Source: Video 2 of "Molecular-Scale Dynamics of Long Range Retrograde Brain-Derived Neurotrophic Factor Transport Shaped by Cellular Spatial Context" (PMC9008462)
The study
The authors grow dorsal root ganglion neurons from E14 rat embryos in microfluidic devices that separate axon endings from cell bodies, add BDNF coupled to quantum dots (BDNF-QD) to the axon endings, and track single particles in the axonal compartment, the microchannels and the cell body compartment.

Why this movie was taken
It is the example for axons inside the microchannels, between the two compartments. Living neurons at 37°C received 250 pM BDNF-QD655 for 10 min, then were rinsed and imaged within 2 h (exact time for this movie not stated). Widefield fluorescence, one focal plane, about 17 frames per second; a clock in seconds is printed. Bright grey spots are QD signal; QDs blink. Coloured points and lines are software-computed localizations and tracks; the colour bar (1 to 9) gives the sequence number, not speed. Axes are in µm. The background may change to a time-projected image. The axons are not separately labelled, and the side facing the cell bodies is not marked.

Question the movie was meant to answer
How, if at all, do individual BDNF-QDs move along axons in the microchannels?

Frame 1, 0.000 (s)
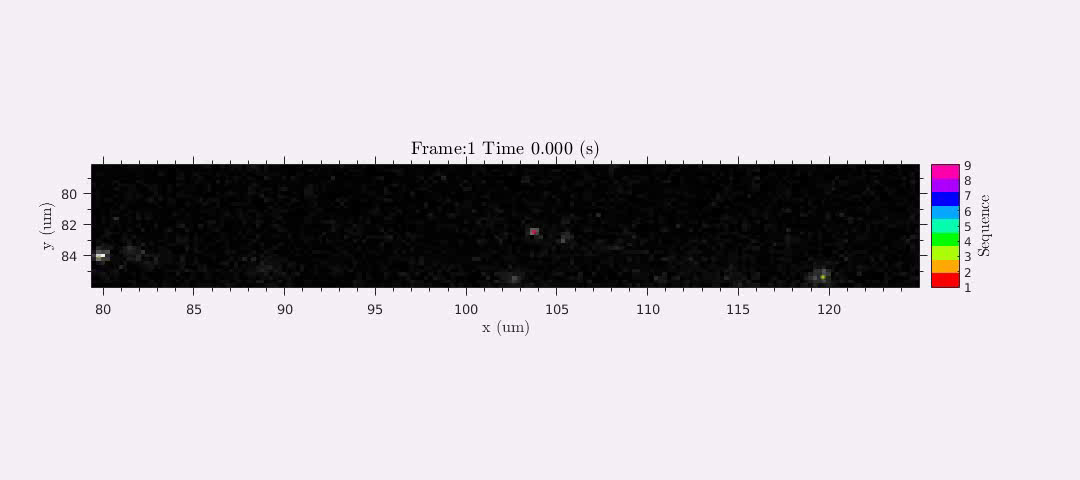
The sensory axons in this channel link their endings, where BDNF-QD was applied, to cell bodies in the other compartment. From other work, BDNF binds TrkB and p75NTR at the ending, and the ligand-receptor complex is endocytosed. The resulting signalling endosome is carried toward the soma by dynein along microtubules whose plus ends point distally, bringing survival and gene-regulatory signals to the nucleus. Kinesins on the same carrier can oppose dynein, so pauses and short reversals are possible. The experiment asks whether individual cargoes in this mid-axon stretch run, pause, reverse or merely jiggle.

At the start, BDNF-QD is sparse here: a handful of separate spots over about 45 µm, a few bright and compact, others faint and blurred, probably out of focus. Two carry a localization, and no track has formed yet. Their distance from the endings suggests that axons have already internalized BDNF and moved it inward, but one frame cannot show motion, or exclude QDs stuck to the axon surface or channel floor. The quantum dot reports BDNF position only; the carrier, its receptors and the axon itself are unlabelled, and a dark stretch may still hold a blinked-off dot. Sustained directed movement along the channel would be the evidence for motor-driven transport.

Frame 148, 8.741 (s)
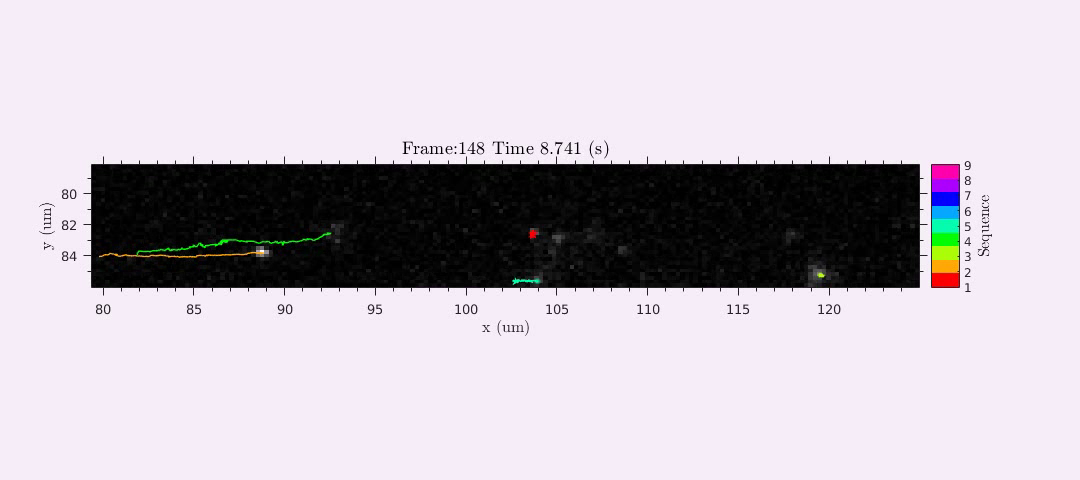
BDNF cargoes are being hauled along the axons by motors: two QDs travel the same way along the channel for the whole interval, about 9 and 11 µm in 8.7 s, averaging roughly 1.0 and 1.2 µm/s. Both vary in pace. The leading one slows, with small knots in its track, then resumes at about 1.5-2 µm/s before slowing again. Such sustained one-way travel is not diffusion, and the differing speeds alongside stationary dots argue against stage drift or simple flow. Brief motor detachment, kinesin opposition or a microtubule obstacle could explain the slowing. Given BDNF's entry at the endings, this is probably dynein-driven travel toward the soma, though the soma side is unmarked.

An untracked, out-of-focus blur probably advances the same way at over 2 µm/s. Another dot shifts only about 1 µm, and two merely jiggle, perhaps on paused carriers or stuck outside the axon. The separate tracks may be different axons or different microtubules.

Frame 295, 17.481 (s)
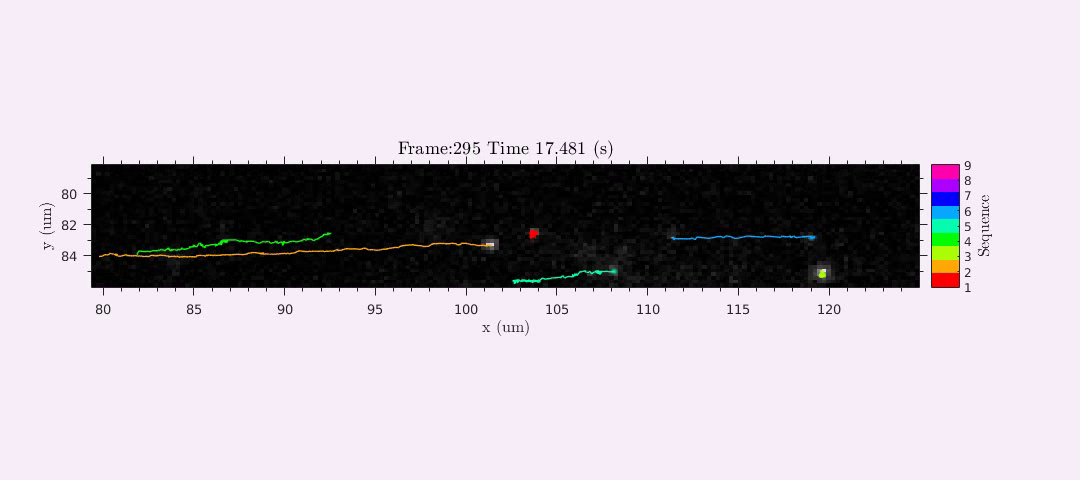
Four tracked BDNF cargoes have now moved the same way along the channel, each at its own pace, as expected of motor-driven carriers rather than shared flow. One has covered about 21 µm without a visible reversal; in this interval it averages about 1.4 µm/s, starting from a brief halt and then ranging from roughly 0.7 to 2.0. A newly tracked cargo was probably a faint dot that had halted near 105 µm. It restarts at about 10 s, runs at roughly 2.5 µm/s past another faint carrier that is itself advancing, and slows abruptly on reaching a faint stationary dot near 118 µm. That dot is not seen again, so it may have been displaced, picked up or blinked off; a BDNF-carrying roadblock is possible.

The dot previously listed as shifting only about 1 µm proves to be slow, not stuck: it advances another 4 µm with hesitations. Its carrier probably resumed motor engagement after a pause. The former leader's track ends, but a blur ahead of it creeps on and is apparently overtaken, suggesting defocus rather than arrest, on a separate microtubule or axon. Two dots still only jiggle. Consistent direction supports dynein-driven retrograde transport, without identifying the motor.

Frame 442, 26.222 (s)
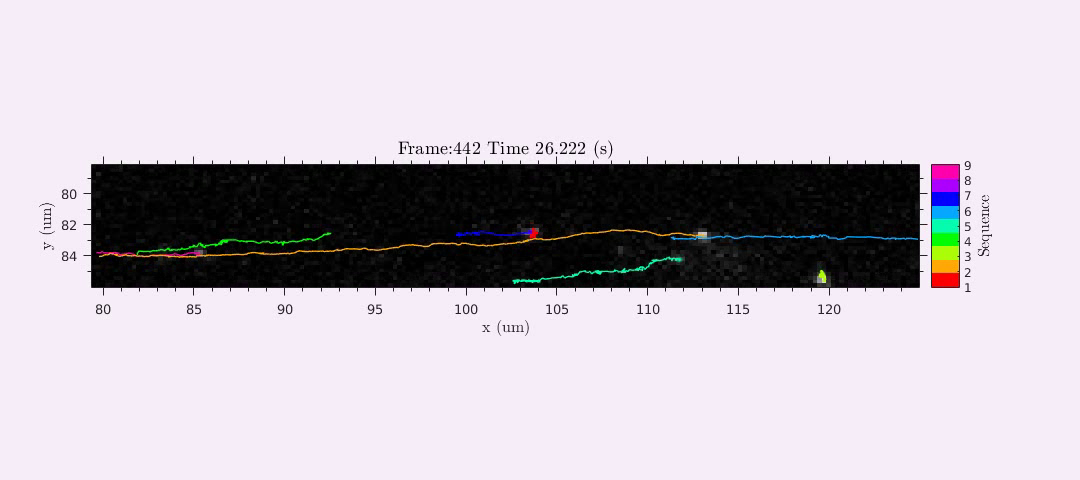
Motors keep carrying BDNF the same way along the channel, now with a clear stop-and-go pattern. The longest-tracked cargo has gone about 33 µm without a visible reversal. It slows to roughly 0.25 µm/s beside a jiggling dot, passes it at 1.8-2.5 µm/s, slows again, then resumes. A stalled carrier could be a roadblock that the cargo's motors bypass, but one slowing may be coincidence, and the dot could lie in another axon or outside.

A second cargo leaves the field after speeding up to about 2 µm/s, while a slower one creeps on at about 0.4. A newly tracked cargo hesitates, then reaches the same jiggling dot at about 1.5 µm/s. It is probably the former leader back in focus, supporting defocus rather than arrest. Another newcomer enters at roughly 2 µm/s, close to the longest-tracked cargo's path, perhaps within the same axon. Successive same-way arrivals strengthen the case for dynein-driven transport from the endings.

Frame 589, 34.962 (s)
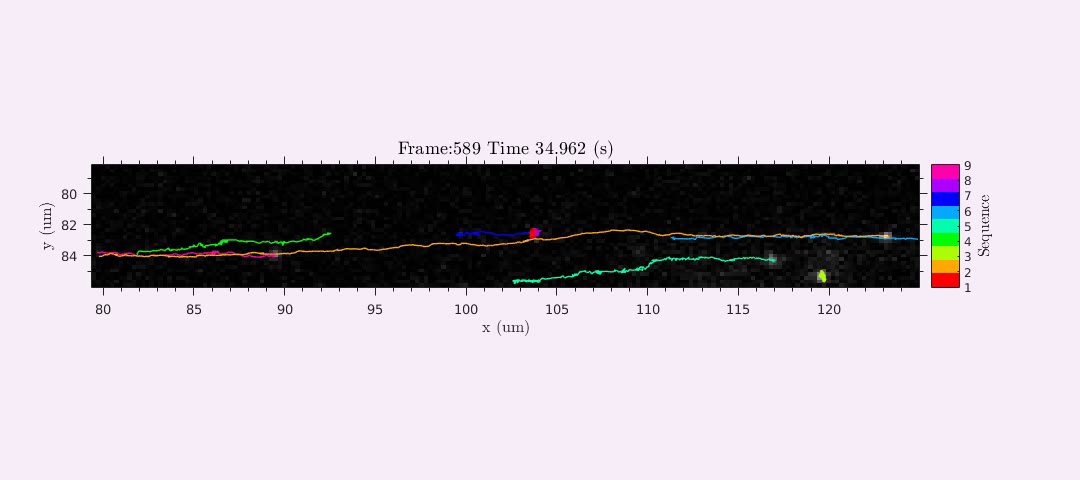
Motors carry BDNF along the channel with pauses between runs, and the newest arrival shows this best. It moves about 1 µm, stays nearly still for some 6 s, then covers about 3 µm in the last 1.4 s (about 2 µm/s). No labelled dot lies at its pause, so stalling needs no visible BDNF cargo as obstacle; its dyneins may have lost grip, been opposed by kinesin, or met something unlabelled.

The longest-tracked cargo adds 10 µm (about 43 in total, still no visible reversal), closely retracing an earlier cargo's path, probably in the same axon. It slows to about 0.6 µm/s near where that cargo's track wobbled, possibly a local feature, and again near 120.5 µm, then speeds to about 2. The slow cargo now averages about 0.6 µm/s with a brief hesitation, and a defocused blur also advances.

The cargo that reached the central jiggling dot goes past it. A spot separates from the dot at about 27 s, travels on at 1.5-2 µm/s and fades out of focus near 109 µm by 30 s, while the dot stays behind. The dot did not stop this carrier, perhaps because it lies on another microtubule, in another axon or outside.

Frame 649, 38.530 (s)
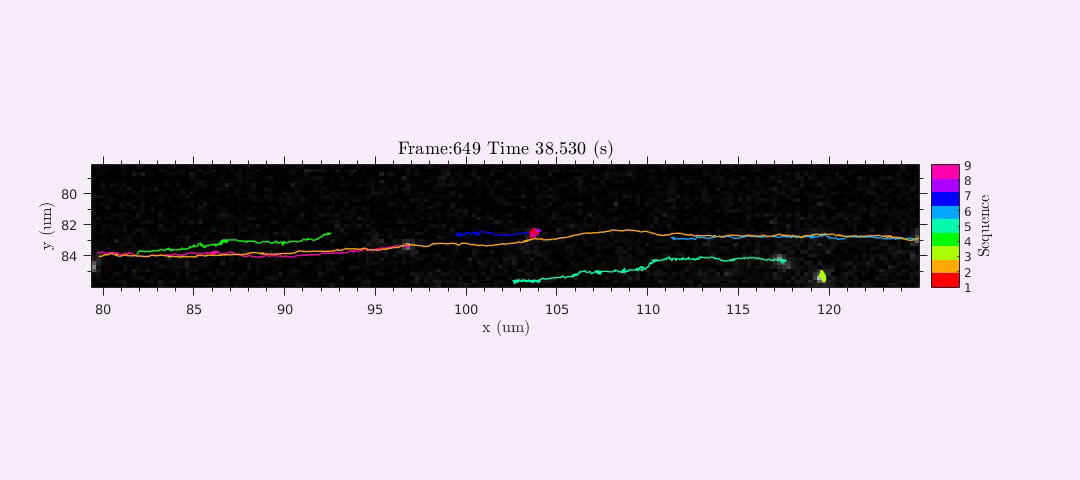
Motors keep moving BDNF the same way, and carriers switch between fast, slow and nearly halted travel independently of one another. The newest arrival, which had just restarted after its pause, now runs about 7 µm in 3.6 s (about 2 µm/s). It dips to roughly 1 µm/s midway, then speeds up again. Its path converges with that of the longest-tracked cargo, which suggests a shared axon, perhaps with an initially separate microtubule.

Meanwhile the longest-tracked cargo nearly stops for about 1.5-2 s, then resumes at roughly 0.8 µm/s and reaches the edge of the field. It has covered about 45 µm with no clear reversal. The slow cargo advances only about 0.6 µm, mostly early on, then almost stalls. This is probably weak net motor force, through few engaged dyneins, opposing kinesin or a local obstacle; the movie cannot tell these apart.

A faint untracked dot that had sat near 108.6 µm for about half a minute, blinking, now travels some 3 µm in the same direction as the others. A long-immobile BDNF dot can therefore be a paused carrier that regains motor engagement. A blurred QD appears at the entry side but shows no clear travel yet, and the two tracked jiggling dots stay put.

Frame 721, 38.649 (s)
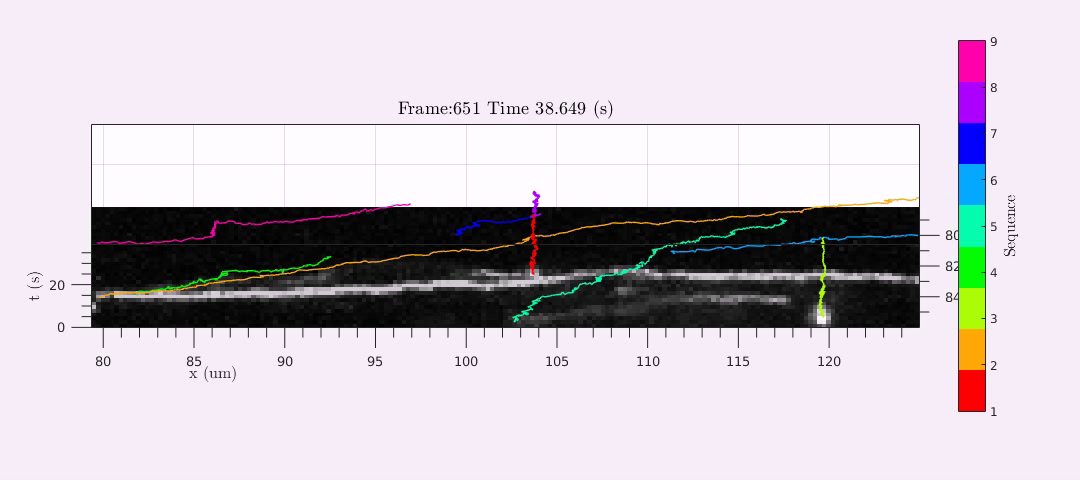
Only about 0.1 s passes, so the system itself does not visibly change. The background is now a time projection, and the tracks are tilting into a time axis, so slope reflects pace only roughly. The projected BDNF-QD signal forms one almost continuous line across the field, the route of the longest-tracked cargo. The projection keeps peak rather than accumulated brightness, so a single bright passage is enough to draw that line. Other cargoes follow stretches of it, which strengthens the case for a shared axon, although closely bundled axons remain possible. The slow cargo follows a separate, fainter path, about 15 µm in 38 s or 0.4 µm/s, as if on another axon.

A faint haze bridges the gap between the former leader's lost track and the later one, supporting one cargo that went out of focus and returned before passing the central jiggling dot. Both tracked jiggling dots stay within a fraction of a micrometre throughout. They may be anchored or outside axons, but a fainter dot that moved off after a long halt shows that a paused carrier can look the same. Moving cargoes show steps and pauses but no sustained reversal, which fits dynein-dominated retrograde transport.

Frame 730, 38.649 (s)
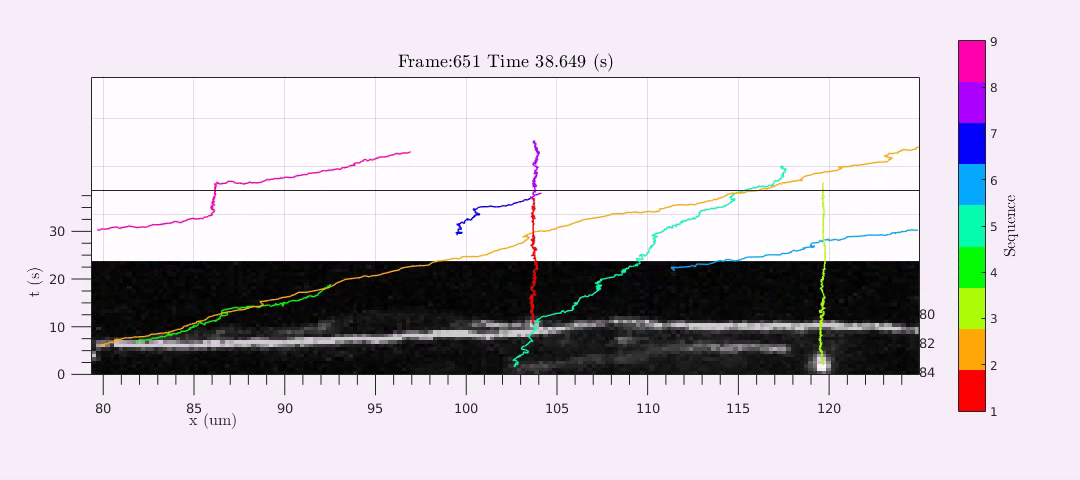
No biological time passes here: the clock stays at 38.649 s while the same tracks are turned to face the time axis, so this adds evidence rather than an event. The motor-driven cargoes now separate by how they progress. The longest-tracked one climbs in long runs with brief flattening of pace, the newest shows its roughly 6 s halt between two fast runs, and the slow one advances in short steps throughout, as if its motors repeatedly stall and re-engage. Because these halts fall at different times, each carrier's motor balance or local track probably sets its pace.

Small backward kinks are visible, but they span only tenths of a micrometre, little beyond the jiggle of the immobile dots, so they need not be kinesin-driven reversals.

Joining the former leader's two tracks requires about 0.7 µm/s across the gap, which matches the blur seen creeping there in the earlier frames. Its second track ends as the central dot's track changes label, so the software probably merged or swapped them; the cargo itself had been seen moving on past the dot.

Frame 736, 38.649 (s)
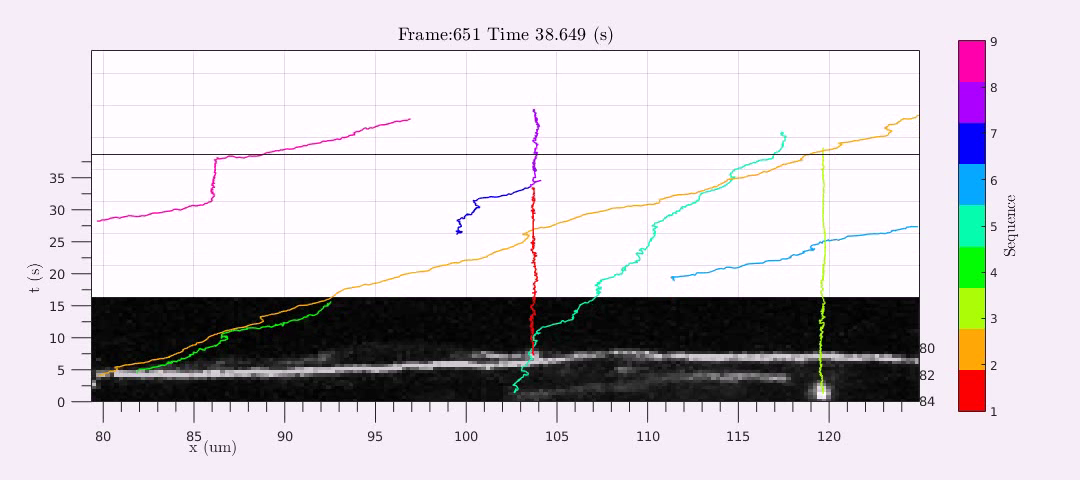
No biological time passes: the clock stays at 38.649 s while the same tracks turn further toward the time axis. The fuller view compares two BDNF cargoes that began about 2 µm apart. The former leader stays ahead for its whole first track, and is nearly 4 µm in front when that track ends at about 8.5 s, although the tilted view makes the two lines nearly touch. If the later track is the same cargo, it reaches 99-100 µm about 3 s after its follower and takes about 7 s to cover the next 4 µm, against about 4 s for the follower. This fits overtaking during the defocused stretch, probably on separate microtubules or neighbouring axons, and points to carrier-specific motor engagement or a local obstacle. Defocus is the likeliest reason that the first track broke, since the two spots were well apart.

The longest-tracked cargo averages about 1.2 µm/s over 38 s, pauses included. The two immobile dots stay near-vertical, showing no net transport.

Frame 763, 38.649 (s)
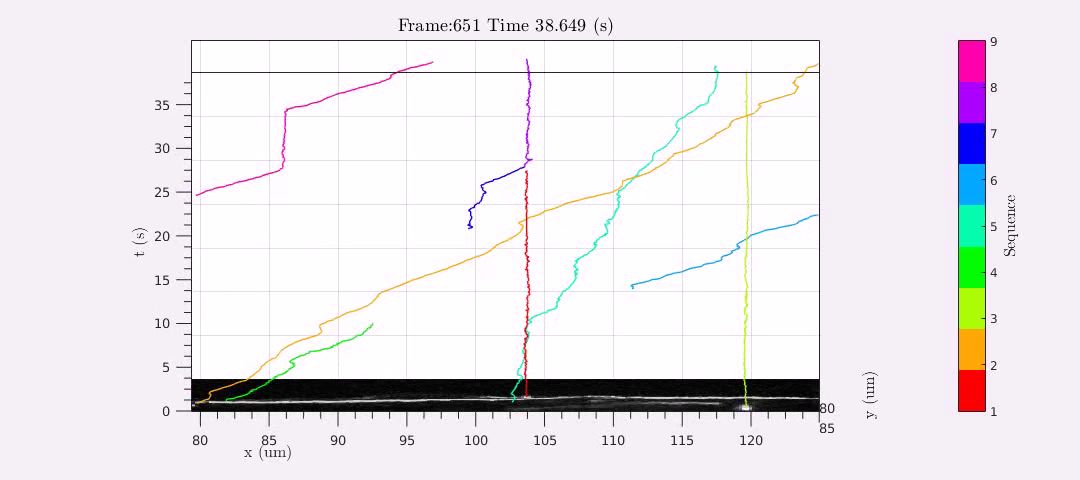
No biological time passes; the view becomes almost a pure distance-against-time plot, so slopes now report speed more faithfully. The newest BDNF cargo runs at about 2 µm/s, halts abruptly, holds within a few tenths of a micrometre for 6-7 s, then resumes at about the same speed. Its motors therefore seem to switch between engaged and disengaged states, and the carrier probably stays tethered while halted. The slow cargo instead creeps in many short steps, as if repeatedly stalling.

The former leader also hesitated within about 0.7 µm of that halt, which hints at a local obstacle, yet the longest-tracked cargo passed there without a comparable stop.

Crossing tracks need not mean contact. The fast cargo that left the field crosses the track of the immobile dot near 119.7 µm, but that dot lies a few micrometres to the side. Its slowing began earlier, near 118 µm, exactly where a fainter stationary dot had been seen on its path until it arrived. The longest-tracked cargo later slowed within about a micrometre of there too, so a stalled carrier or other local obstacle is plausible. In other neurons, stationary cargo can impede moving carriers (PMC6823667).

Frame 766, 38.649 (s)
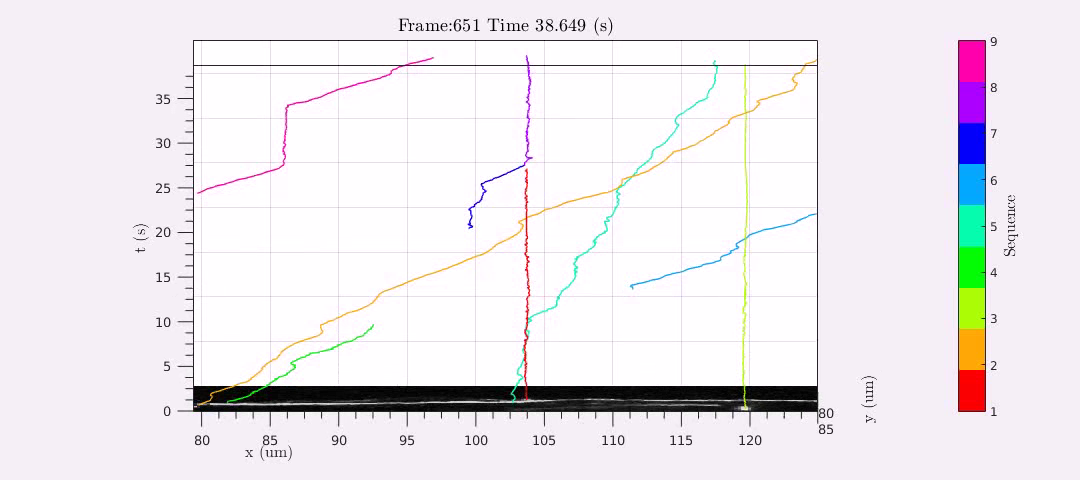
No biological time passes: the clock stays at 38.649 s while the plot turns almost edge-on, so slope now reads as speed. The slow BDNF cargo is limited mainly by its halts. It advances little over 1 µm in the first 10 s, then covers about 2 µm at over 1 µm/s, and later alternates short runs with stalls near 107, 110 and 115 µm. Its motors can therefore pull well, but probably lose productive engagement often.

The longest-tracked cargo and the former leader slip back about 0.15-0.25 µm during slowings, no more than the full range over which the immobile dots jiggle. Brief kinesin opposition or elastic recoil of a tethered carrier could do this, but these are not sustained reversals.

Where the former leader meets the central dot, the joined track jumps about 0.4 µm forward and returns. The jump coincides with the moment a spot was seen leaving the dot and travelling on, so the passing cargo probably pulled the combined position briefly before the software kept only the dot that stayed.

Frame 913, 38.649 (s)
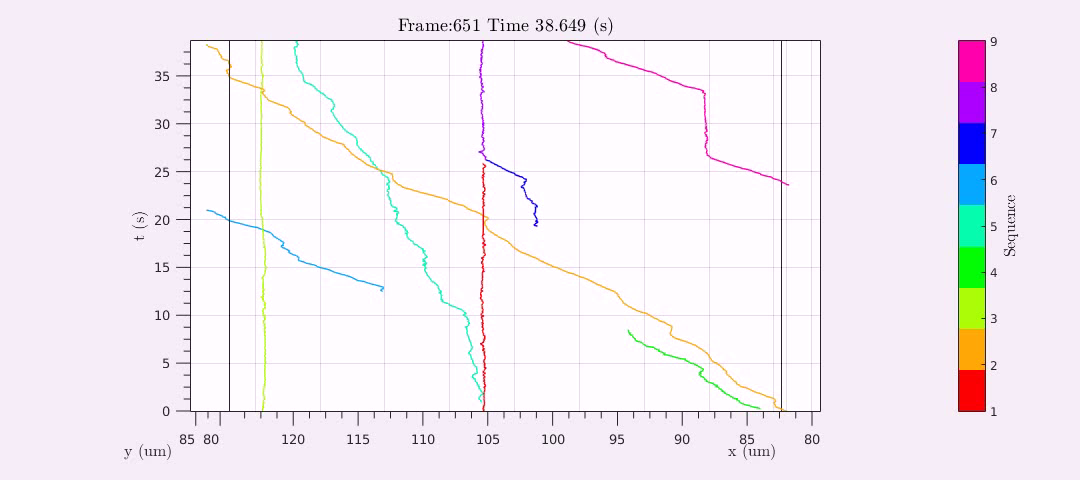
No biological time passes: the clock stays at 38.649 s while the plot turns to be viewed from the opposite side. The mirrored slopes are not a transport reversal; every hauled BDNF cargo still heads toward the same end of the channel.

The turn briefly looks down the channel's length, separating cargoes sideways. The slow cargo lies roughly 1.5-2 µm to the side of the longest-tracked one where their distance-time tracks cross near 24.5 s, so that crossing was not a contact. This fits a separate axon, and makes its stalls a matter of its own motors or track. The longest-tracked cargo, the newest arrival and the one that left the field stay close to one route, consistent with successive carriers sharing an axon or tight bundle.

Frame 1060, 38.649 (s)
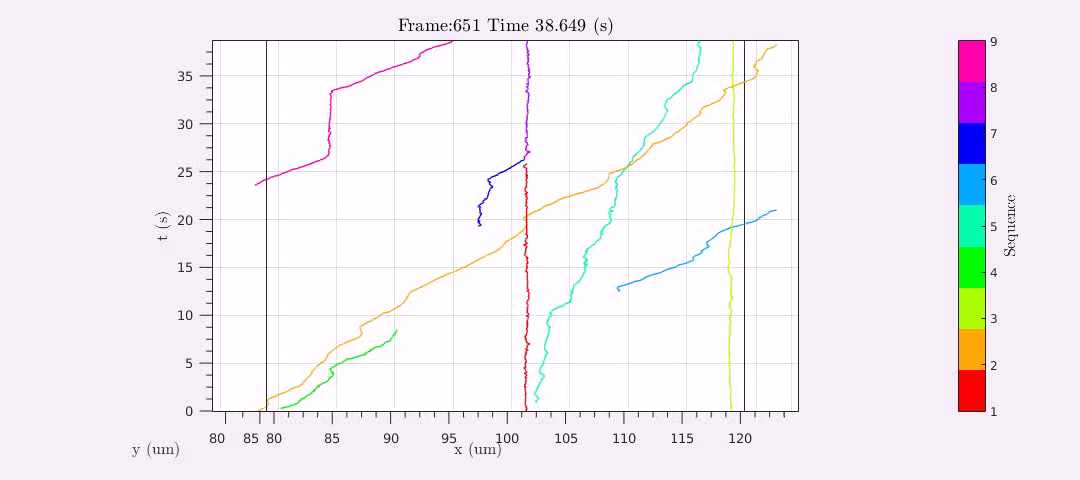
No biological time passes: the clock stays at 38.649 s while the plot turns through an end-on view to face the opposite way, so the flipped slopes are not a transport reversal.

The end-on view shows how the BDNF carriers share space. The former leader and its follower begin almost in line, but the former leader drifts about 1 µm sideways before its track ends, while the follower keeps its lateral position over that stretch. They probably used different microtubules in a wide axon, or neighbouring axons, which makes overtaking plausible. The later track lies within about half a micrometre of the central dot's line, yet the cargo was seen to continue beyond it, so near alignment did not mean a blocked path.

The newest cargo halted close to the longest-tracked cargo's route, but roughly 0.8 µm beside the former leader's hesitation. This weakens the earlier hint of a shared obstacle and favours a carrier-specific or temporary loss of motor engagement.

